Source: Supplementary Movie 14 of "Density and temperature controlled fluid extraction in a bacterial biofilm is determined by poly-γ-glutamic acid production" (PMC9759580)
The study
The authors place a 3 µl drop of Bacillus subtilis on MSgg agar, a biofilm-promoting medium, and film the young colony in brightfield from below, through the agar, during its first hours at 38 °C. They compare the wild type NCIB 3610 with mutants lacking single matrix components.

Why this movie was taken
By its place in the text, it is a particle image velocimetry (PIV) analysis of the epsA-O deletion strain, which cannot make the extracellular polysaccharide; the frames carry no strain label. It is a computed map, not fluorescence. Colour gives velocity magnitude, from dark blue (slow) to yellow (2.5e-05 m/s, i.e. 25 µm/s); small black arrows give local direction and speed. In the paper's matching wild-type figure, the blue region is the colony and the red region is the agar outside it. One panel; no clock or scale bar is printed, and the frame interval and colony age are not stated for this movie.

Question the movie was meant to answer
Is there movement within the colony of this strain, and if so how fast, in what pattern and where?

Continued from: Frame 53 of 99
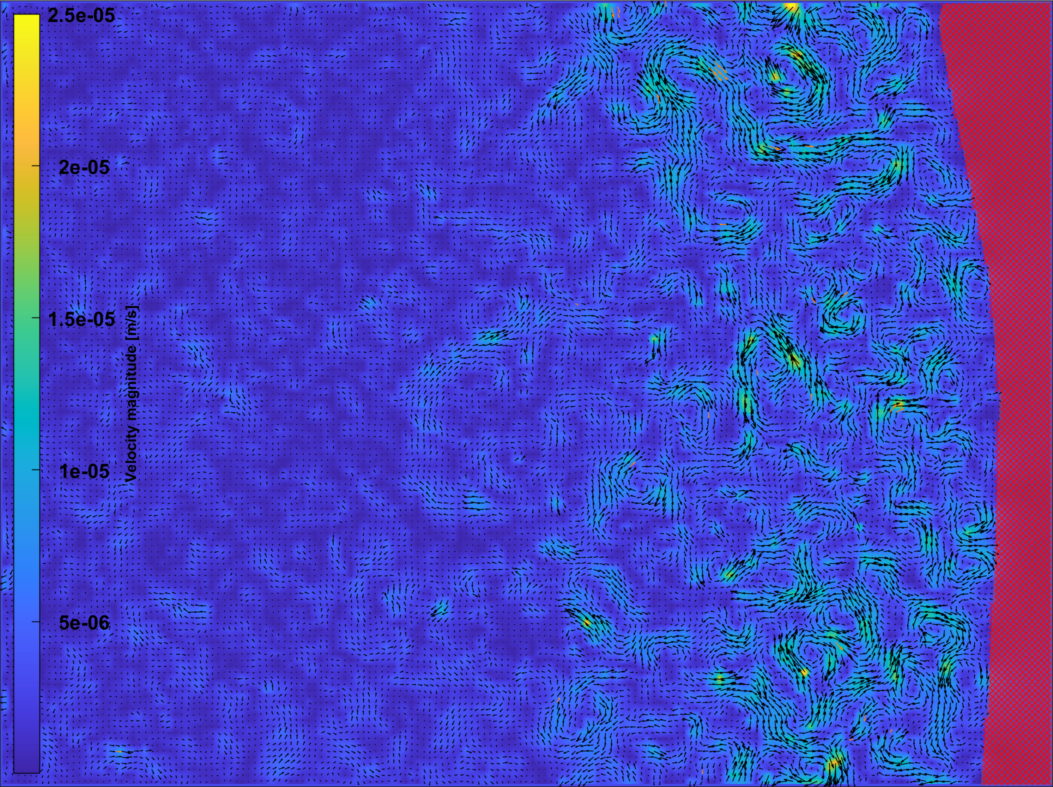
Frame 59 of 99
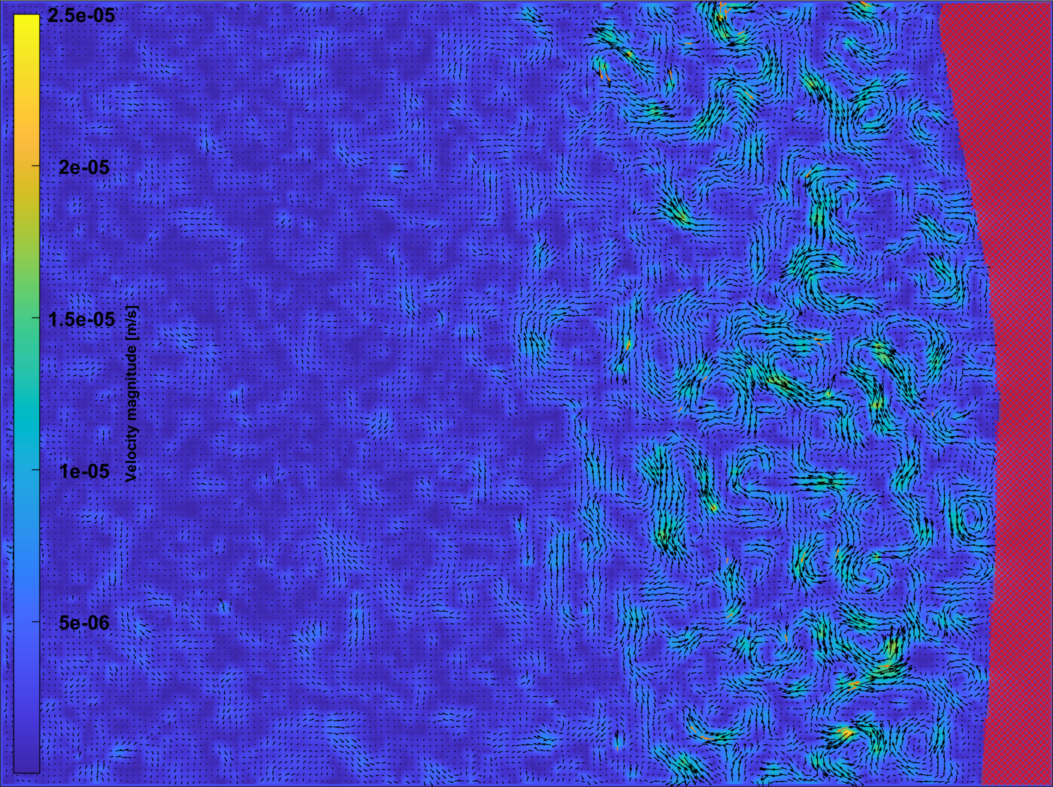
The outer cells close the hairpin into a vortex: its two limbs join across the top, and the cells circle for about four frames at 9–10 µm/s, with spots near 12–17. The loop then opens, leaving a slanting stream by the end. Two neighbouring jets can therefore become one rotation when fluid turns between them, another route to a vortex besides a single stream bending. Closer to the colony edge, a winding stream lasts about four frames before weakening, and cells circle in a small vortex against the boundary at the end.

At the inner margin, the long path with its inward branch breaks up. Farther along, cells form several streams parallel to the quiet interior, which shift and reconnect but persist for about five frames. This is stronger support for a soft wall than the earlier single streams, although chance alignment remains possible.

The broad arc behind the band strengthens for a frame, then fades within about two more, so that motion was again transient. The deeper interior stays slow and the colony edge fixed.

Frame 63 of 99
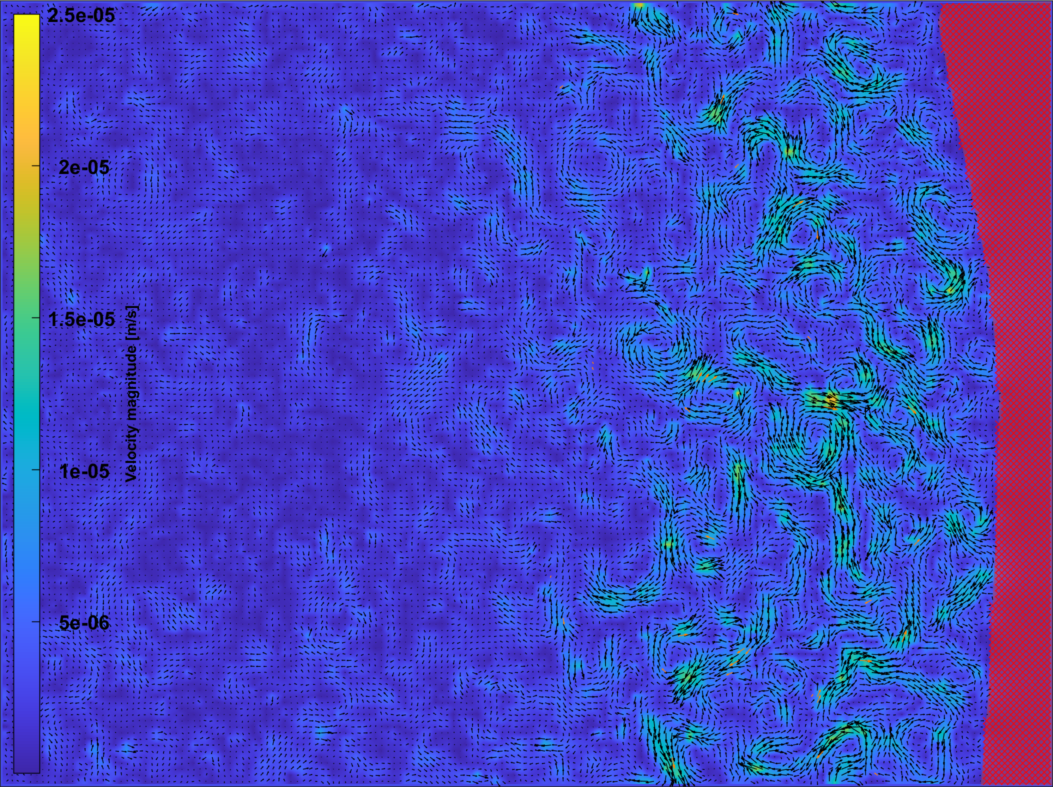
The outer cells build a connected flow path in mid-band, with a vortex in its bend. A slanting stream persists throughout at about 9–11 µm/s, with spots near 14–20, and its outer end first turns sharply. Cells then begin circling beside the turn, and over two frames the rotation widens into a round vortex before opening into a U by the end. Nearby, two small swirls are replaced by a long stream that runs for about three frames. Probably, shear from the fast stream helps turn the neighbouring rods and fluid, so jets and vortices sustain each other for a while.

The small vortex against the colony edge lasts about four frames before loosening, which modestly supports a stabilising boundary.

The streams parallel to the quiet interior mostly break up within two or three frames, so any soft-wall effect is temporary. Elsewhere at that margin, a weak arc and a weak, broad ring, near 5–7 µm/s, appear slightly farther inward, but too recently to show recruitment. The deeper interior stays slow and the colony edge fixed.

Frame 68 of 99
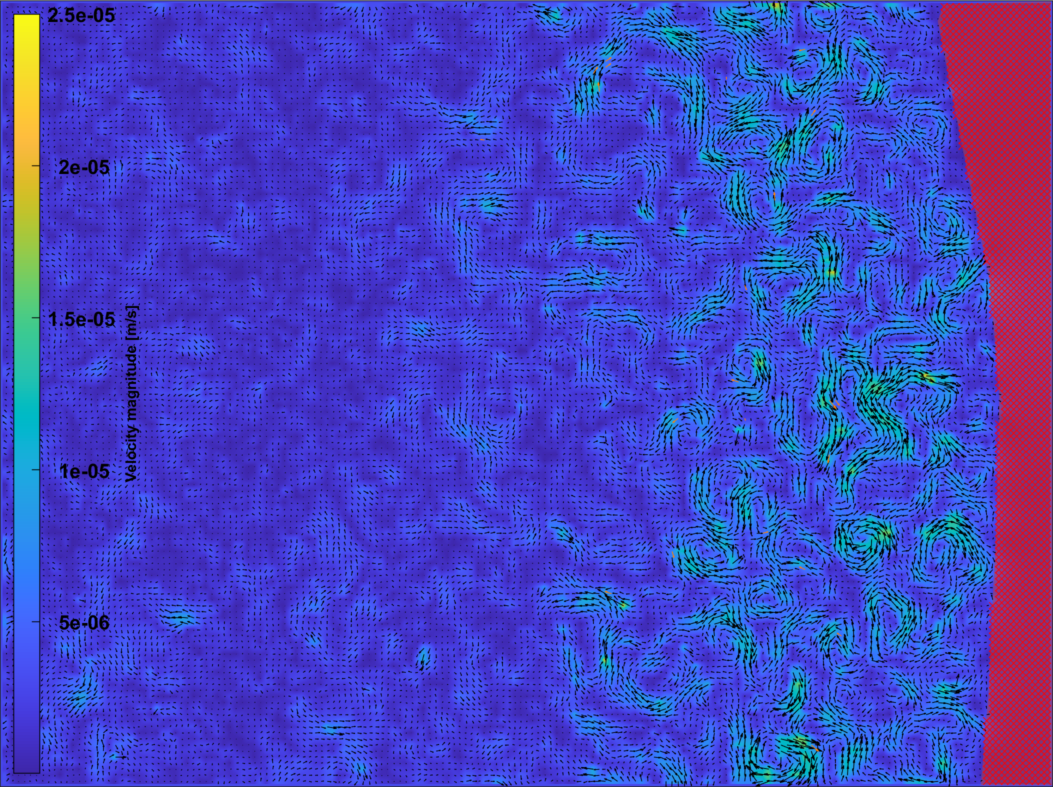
The outer cells re-close the U in mid-band into a vortex, then lose it while a second forms down the same stream. The first rotation is round within two frames and widens, with a patch near 16–20 µm/s on its rim. It then opens, and its cells leave in winding streams. The long stream beside it shortens as its far end curls up. There cells circle for about three frames, mostly near 8–10 µm/s with spots near 14, and by the end another vortex turns next to them, closer to the colony edge. So a site can regain rotation after opening, probably because rods still bent around the turn realign before they disperse. Close packing may also set the similar size of the two late vortices.

At the inner margin, the arc shrinks to a patch lasting about four frames, and the broad ring gives way to weak streams reaching slightly inward. This looks more like repeated local stirring than advance of the active band: the deeper interior stays slow and the colony edge fixed.

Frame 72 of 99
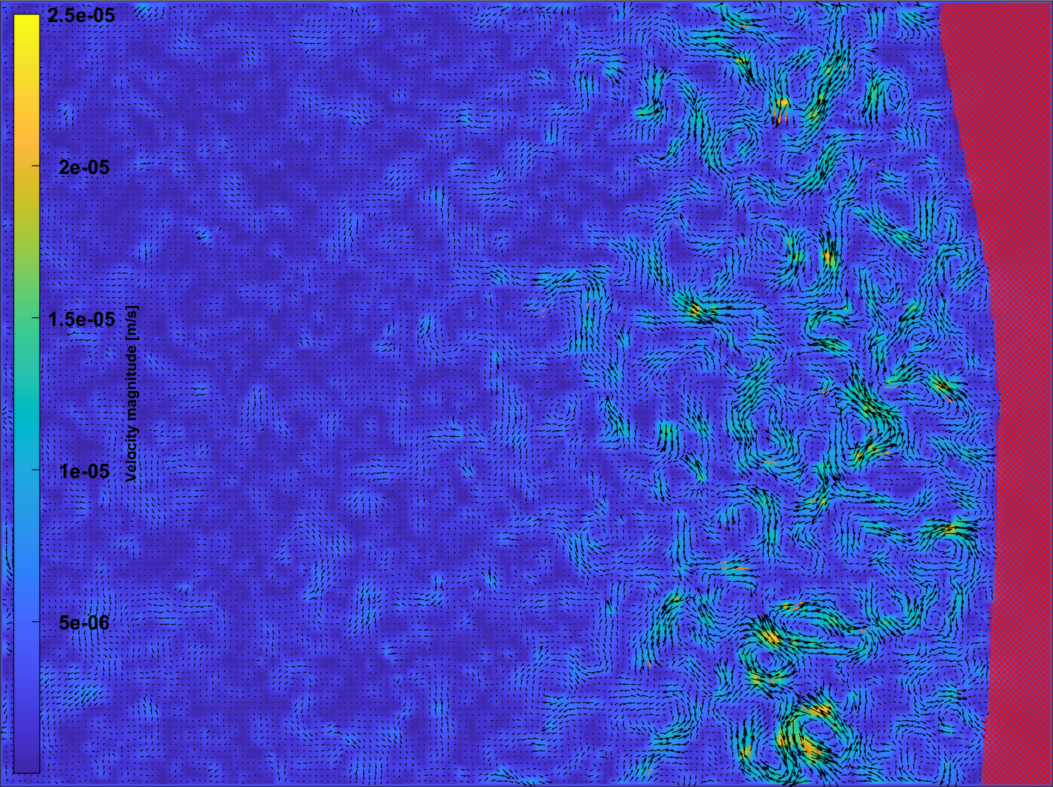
The outer cells shift their most intense rotation along the band, as the paired vortices near the colony edge break down and new ones spin up farther along. The inner of the pair thins to an arc and fades over about three frames. Its partner opens and ends as a short stream near 12–16 µm/s. Farther along, a bent stream closes into a strong vortex, mostly at 10–15 µm/s with spots near 17–20. Beside it, over the last two frames, a smaller vortex and an elongated loop come to share one fast limb. They turn in opposite senses, like meshed gears, so each probably reinforces the other; vortices in pillar-bound *B. subtilis* settle into the same alternating order [PMC6203773].

In mid-band, a sharply bent stream speeds up, then weakens, but keeps its kink throughout without rolling up. Bending alone therefore does not ensure a vortex; neighbouring flow may hold the kink in place.

At the inner margin, several curved streams fade while one lengthens through a corner. The active band gains no lasting ground, the deeper interior stays slow and the colony edge stays fixed.

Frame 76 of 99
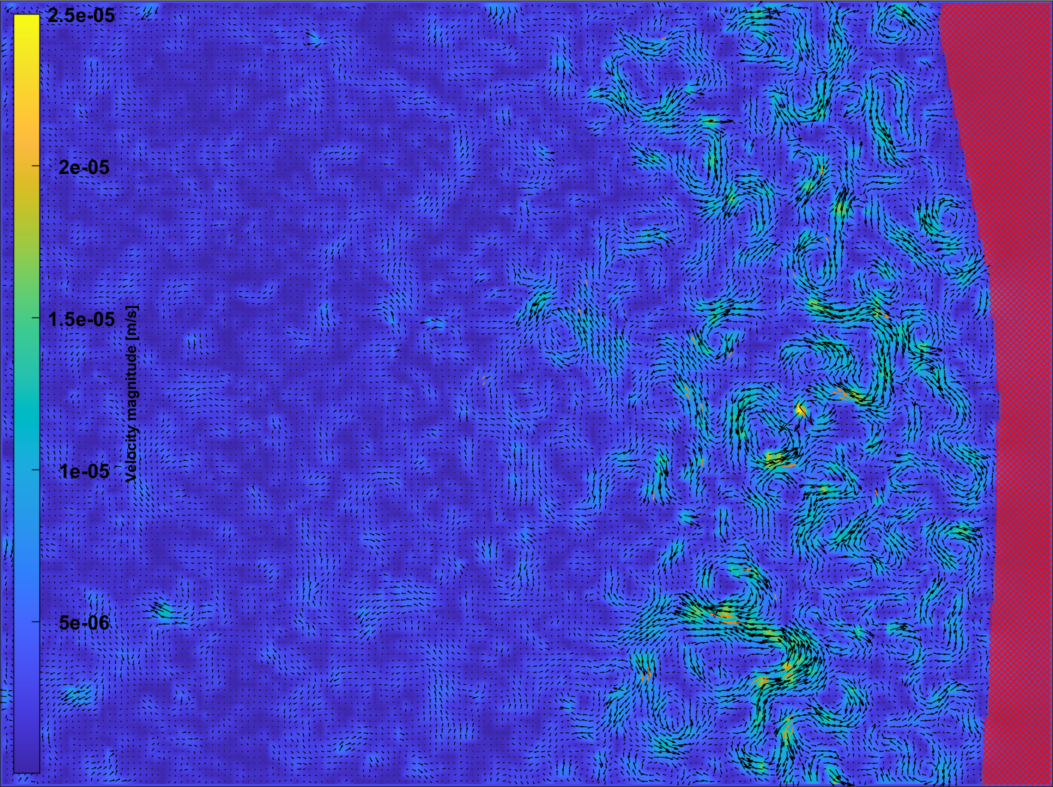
The outer cells turn the fast limb shared by the two linked rotations into one broad, hooked stream. Both rotations are lost within about two frames, while their common limb lengthens toward the interior and bends sharply at its other end. It peaks at about 13–18 µm/s, the fastest broad stream so far, then slows slightly but remains. My suggestion that the rotations reinforce each other therefore held only briefly; probably the rods in the shared limb were best aligned and recruited their neighbours as the weaker sides dispersed. The strong vortex beside them breaks into short streams within about two frames.

In mid-band, a U-shaped stream closes into a round vortex for about two frames, then opens again. Nearer the colony edge, the fast bent stream weakens and others link into a winding path.

At the inner margin, cells move together in a broad arch that then fades to weaker streams. Isolated faster spots deep in the interior are too brief to show mobilisation. The deeper interior otherwise stays slow and the colony edge fixed.

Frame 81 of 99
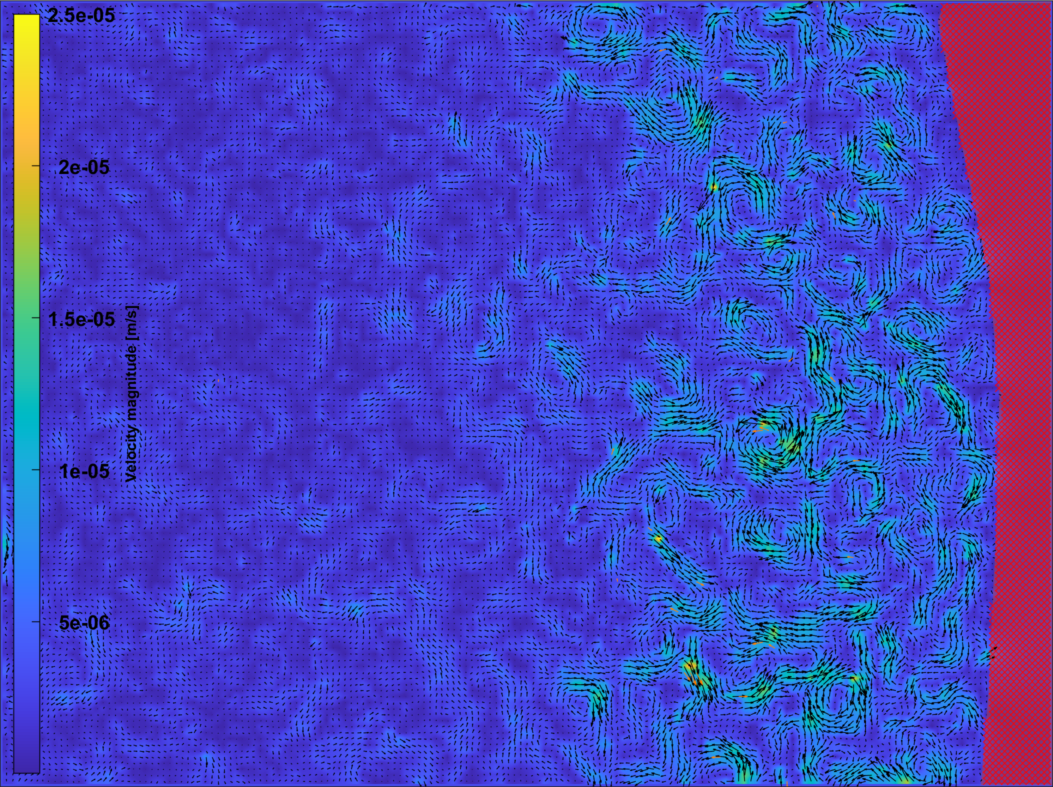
The outer cells hold one mid-band vortex in place for about four frames while the broad hooked stream nearer the interior falls apart. The loop that had just opened first narrows to a U with its fastest cells, near 15–18 µm/s, in the bend. It then closes into a compact round vortex still turning at the end, with a curved stream running up beside it. This again shows a site regaining rotation after opening. Probably the tightly bent rods keep driving fluid around the same centre, and the neighbouring stream may help.

The hooked stream curls at its bend, then its long limb weakens, and by the end its cells run in short, separate streams. Streams parallel to the colony edge form over the last three frames, which would fit a guiding boundary, though streams meet the edge at other angles about as often.

At the inner margin, a slender loop with one fast limb appears late. The isolated spots in the interior vanish at once or leave only weak streaks, so nothing there is mobilised; the edge stays fixed.

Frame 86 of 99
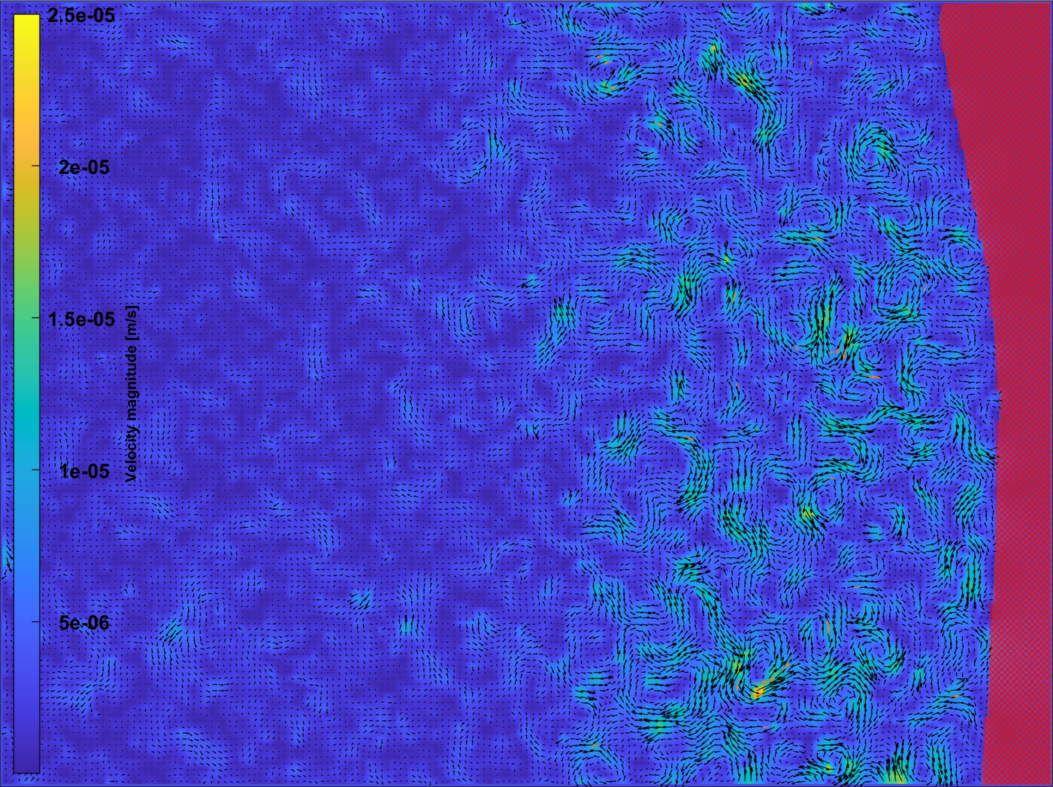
The outer cells lose their compact mid-band vortex within about two frames, but rotation starts next to it, farther along the band. There, cells circle in a squarish loop, mostly at 8–10 µm/s with spots near 13; its limbs then spread into a U and break into separate streams by the end. The first site does not regain its vortex, so bent rods do not reliably hold a centre. The curved stream may have helped pull the first loop open, while shear between the loops may have spun up the second.

Farther along, joined streams close into a stronger vortex that shifts and tightens over about four frames, at 10–12 µm/s with spots near 15–18, then collapses into a short, sharply bent jet. Near the colony edge, another small round vortex persists for about three frames.

At the inner margin, the slender loop's fast limb contracts to a patch and fades. A separate stream there persists, reshaping, without spreading inward. The deeper interior stays slow and the edge fixed, so activity is relocated, not extended.

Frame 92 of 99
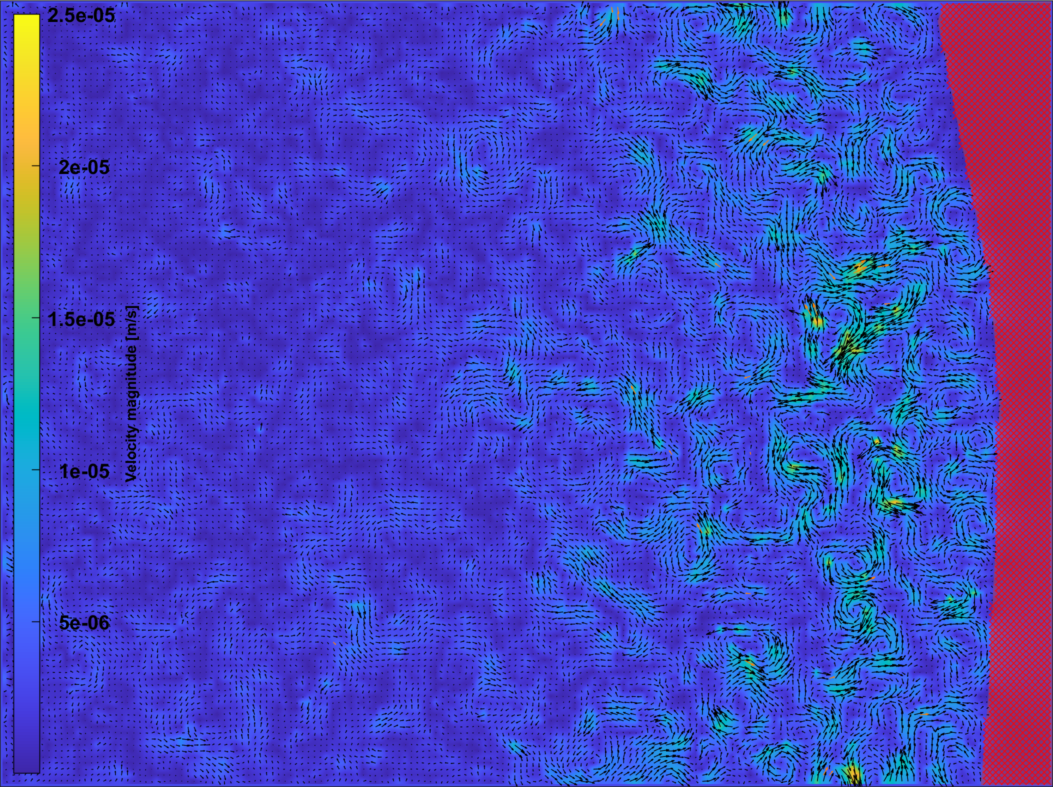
The outer cells pack several rotations side by side behind the colony edge while one jet complex stays active throughout. That complex bends round a quiet centre, then its cells pull into a broad slanting stream at 10–12 µm/s, with spots near 15–18, and a second limb alongside. Farther along, a small swirl opens into a U and becomes part of a winding stream. Beside it, cells turn around a patch near 12–16 µm/s that holds its place for about four frames. A round vortex next to this lasts equally long, and a smaller one joins it at the end. Such a row may form because flow driven by one group turns the rods beside it, and close packing limits the space.

The sharply bent jet I called the end of a collapse was not an end: it weakens, then strengthens again for about three frames.

At the inner margin, the persistent stream fades, and weak arcs reach inward only at the end, too late to show recruitment. The deeper interior stays slow and the edge fixed.

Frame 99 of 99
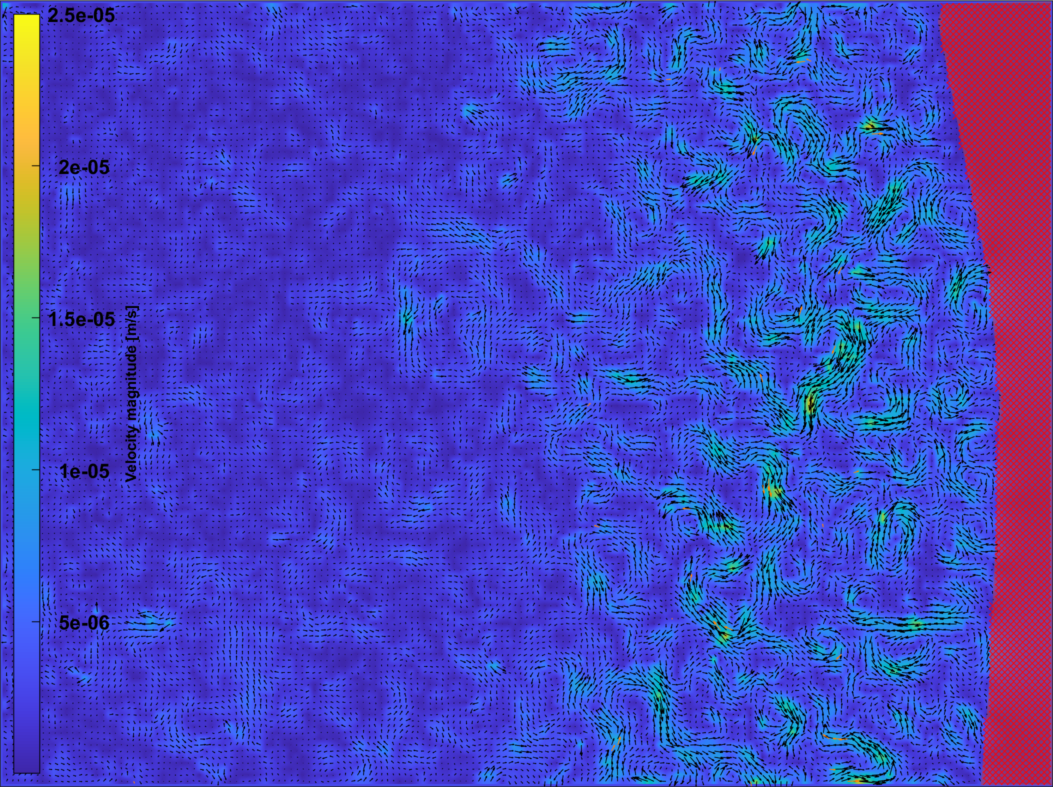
The outer cells carry one broad slanting stream through to the end, at 10–12 µm/s with spots near 15–18, although the loop it belonged to comes apart. The limb across the quiet centre fades, a second stream briefly meets the slanting one in a V, then also weakens. Next to it, an S-shaped path arches over and closes into an oval vortex, which within about two frames gives way to a short, straight jet. The row of rotations along the edge disperses, so packing does not hold it in place.

The weak arcs reaching inward fade, but over the last three frames cells or fluid well behind the band follow a broad arch, with one limb near 6–9 µm/s. This is another local stirring; the deeper interior stays slow.

Throughout the movie, flow is sustained, recirculating and concentrated behind the edge, as expected of dense swimmers. If this is the epsA-O mutant, its polysaccharide is not required. The colony edge itself stays put, within about 2 µm in the matching brightfield recording, but over 10 s that excludes only fast spreading, not growth at micrometres per minute.

